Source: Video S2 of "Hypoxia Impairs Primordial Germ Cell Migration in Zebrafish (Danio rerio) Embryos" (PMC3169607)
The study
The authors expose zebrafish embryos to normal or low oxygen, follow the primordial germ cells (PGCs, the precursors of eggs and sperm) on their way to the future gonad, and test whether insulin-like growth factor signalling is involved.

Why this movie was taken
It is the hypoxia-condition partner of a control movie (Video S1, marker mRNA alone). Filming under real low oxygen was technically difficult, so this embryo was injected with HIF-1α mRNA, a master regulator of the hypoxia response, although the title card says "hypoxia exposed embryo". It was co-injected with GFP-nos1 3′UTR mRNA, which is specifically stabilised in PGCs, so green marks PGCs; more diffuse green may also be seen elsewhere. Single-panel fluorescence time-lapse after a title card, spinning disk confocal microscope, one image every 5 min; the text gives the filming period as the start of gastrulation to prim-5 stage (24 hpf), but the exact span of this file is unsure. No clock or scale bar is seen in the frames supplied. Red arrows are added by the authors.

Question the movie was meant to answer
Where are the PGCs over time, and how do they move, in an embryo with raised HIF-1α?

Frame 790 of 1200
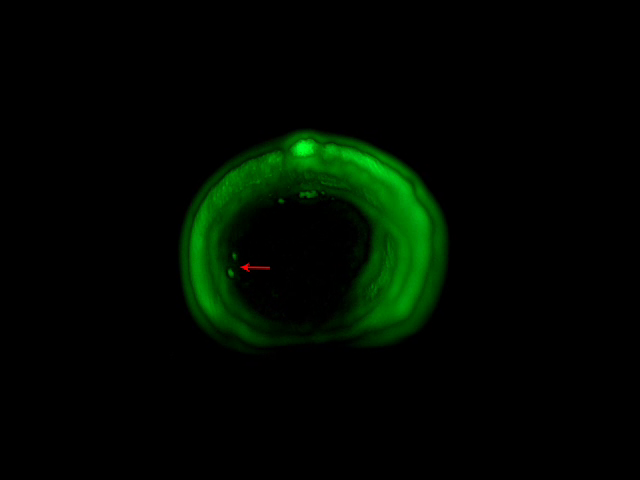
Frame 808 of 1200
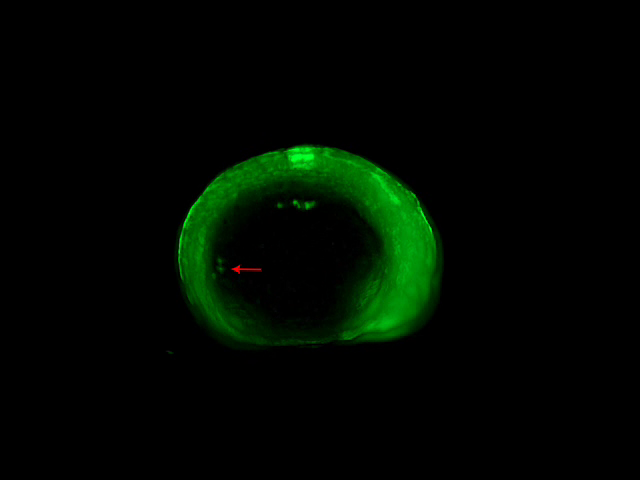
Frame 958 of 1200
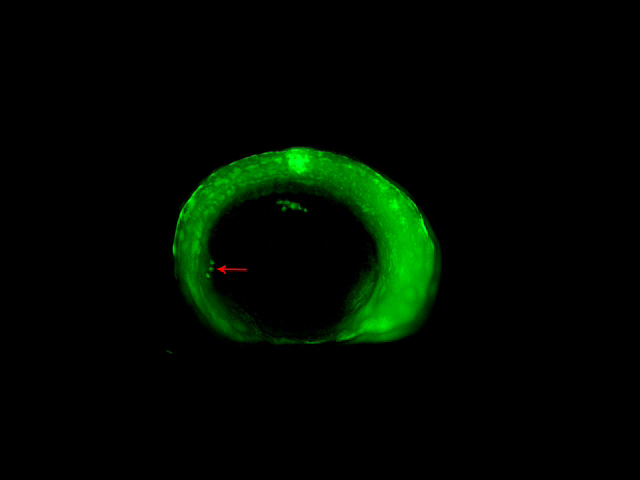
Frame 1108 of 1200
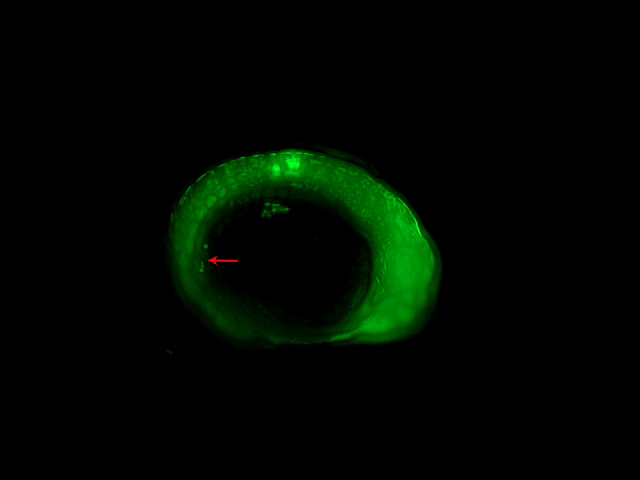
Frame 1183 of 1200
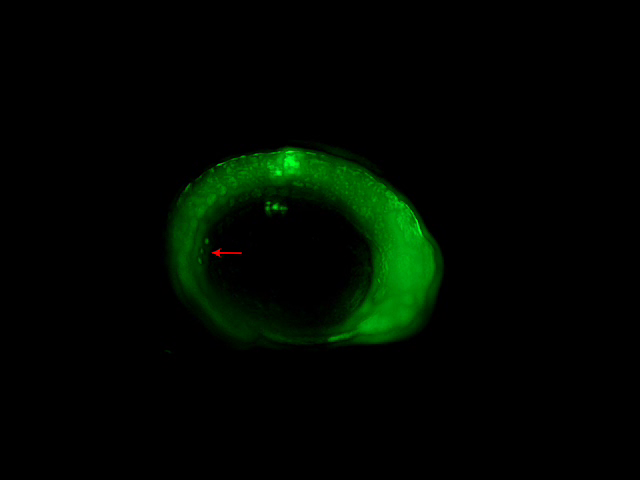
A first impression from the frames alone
The two PGC groups move toward each other from about the same time, which a roll of the embryo cannot explain. Seen: from about 980-1014 the main cluster shifts tailward while the leading outlier moves headward along the trunk border. The bright trunk block drifts slightly tailward over the same frames. Inference: a rigid rotation or shared tailward tissue flow would carry the outliers further tailward, but the leader goes the other way. This supports active crawling more strongly than unequal displacement alone. Similar start times suggest a cue domain such as Cxcl12a being repositioned between the groups, so the outliers may be late yet still responsive to guidance, not lost. Known from other work: PGC clusters normally relocate posteriorly as their Cxcl12a domain shifts. The new part is that distant outliers may start at the same time under raised HIF-1α.

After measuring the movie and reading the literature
One stray germ cell clearly moves toward head
In one zebrafish embryo with raised HIF-1α, one of three stray germ cells clearly moves headward past its neighbouring tissue and the other two probably do so later, while more than half of the main group's tailward shift is the embryo itself moving.

Zebrafish primordial germ cells crawl to the future gonad. In this embryo with raised HIF-1α, three arrowed cells lag far tailward. The first reader proposed that they and the main group approach each other from a common start, implying a shared cue.

Limits first. Tests of guidance (a chemokine map, loss of the receptor) and of depth-matched somatic cells cannot be run here. The control movie is blurred: its tissue motion could not be measured consistently, with estimates from -22 to +2 px, and it has no comparably distant group. I therefore withdraw any contrast with the control and claim no HIF-1α effect.

The file contains 58 images, each held about 19 frames. I measured germ cells against neighbouring trunk texture. An imposed 3 degree rotation was recovered as 2.94, and 43 somatic patches gave the error expected from this method: at most 6.2 px over the outlier window.

One of three outliers is clear: the leader moves headward 14.6-19.8 px beyond tissue under every reference, even against the one clear embryo roll. The other two are probable only. After image 51 they gain 5.5-13.0 px, against a somatic maximum of 5.7, but over the whole window with the nearest reference they gain just 4.2 and 2.7 px. Nearby trunk drifts headward too, so raw motion exaggerates them.

The main group moves 24 px tailward, but 13.8 px is shared with the tissue above it. The residual, 8.8-11.5 px, barely exceeds the somatic maximum of 8.4 and is mostly retraction of the head-side edge. So 'moving toward each other' overstates the cluster's part.

A common start is not supported for any of the three outliers. Fitted onsets are image 39 for the cluster, 46 for the leader, and 52 and 53.5 for the others, which start as the cluster stops. Hand-linking and fixed assumed noise make the intervals too narrow, and an earlier separation at images 27-36 suggests episodic motion.

The source paper says distant germ cells failed to move toward the target, yet that ectopic cells can move. All figures and Table S1 were viewed; none plots tracks or timing. Reviews I opened already describe motile, intermittently polarised germ cells and anterior movement at somite stages. What is left is modest: staggered headward movement of caudal stragglers, one certain and two probable, in a single embryo, cause untested.

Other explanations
(1) One cue domain repositioned between the groups, starting both together (first reader). For: opposite net directions; the leader starts while the cluster is still moving. Against: fitted onsets k=39, 46, 52, 53.5, the trailing pair starting as the cluster stops; no lasting tail-side advance of the cluster. Staggered onsets do not exclude a spreading cue. Test needed: cxcl12a map, Cxcr4b loss; cannot be run. About 12%.

(2) Rigid roll/shift as sole cause. For: real one at k=49-50 (-0.68 deg, -2.5 px), giving the cluster's largest step. Against: wrong sign for the leader. Under 5%, but it contributes to the cluster's motion.

(3) Local tissue flow. For: trunk beside the rear cell itself moves 9.4 px headward over k=44-57; with the inner-margin reference the rear pair's full-window net is only 2.7-4.2 px. Against: the leader. About 7% for the leader, 25% for the trailing pair.

(4) Depth parallax. For: refocus, changing focus, PGCs not at somite depth, residual depends on which tissue band is used. Against: three neighbours start at different times. About 8% for the leader, 15% for the trailing pair, 45% for the cluster residual, which barely exceeds the null.

(5) Identity swaps or division. The three partly merge at k=44-47 near the arrow and were linked by hand; the middle cell's position at k=46 was interpolated by eye. Affects its track and onset most. The fitted intervals assume 1 px noise and a fixed tissue reference, so they are too narrow.

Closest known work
Nearest: PMC3169607 (opened): same movie; says ectopic PGCs can move and distant ones fail to reach the target. Left as new: direction, tissue-corrected amount and staggered timing for three cells in one embryo.
PMC8260996 (opened): PGCs alternate polar and apolar phases, move relative to neighbours, polarise without Cxcl12a. Same motility; no HIF-1α, no caudal outliers.
PMC11165723 (passages): PGCs migrate laterally and anteriorly at somite stages. Same direction, normal embryos.
PMC4837475 (passages): PGCs motile after arrival, compaction by adhesion, cxcl12a fading by 28 hpf. Resembles the cluster shortening; later stage.
PMC3171466 (passages): eel PGCs coalesce and separate while their region is gradually restricted. Other species.
PMC4038371 (passages): ectopic PGC endpoints after estrogen; no tracking.
Weidinger, Doitsidou and Reichman-Fried papers were not opened; they may already describe late-joining posterior PGCs.

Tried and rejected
Raw displacement alone (roll at k=49-50). Polar kymograph: shows the roll, but the bright block splits and is a poor landmark. Unmasked patch tracking, replaced by masked matching and long-gap checks. Six reference-tissue choices and a somatic null: the leader is robust, the rear pair only after k=51, the cluster residual marginal. Shared onset rejected. WITHDRAWN from my first report: that the control cluster travels tailward beyond its tissue, and that the control outlier shows no headward movement relative to tissue; patches give -22 to +2 px and depend on chaining step, so neither can be judged. An earlier leader-rear separation exists before the splice (6 px at k=27, 18 at k=36, about 6 at k=40); cell identity across the splice is insecure, so k=46 may not be the leader's first headward episode. No speeds in micrometres: no scale bar.

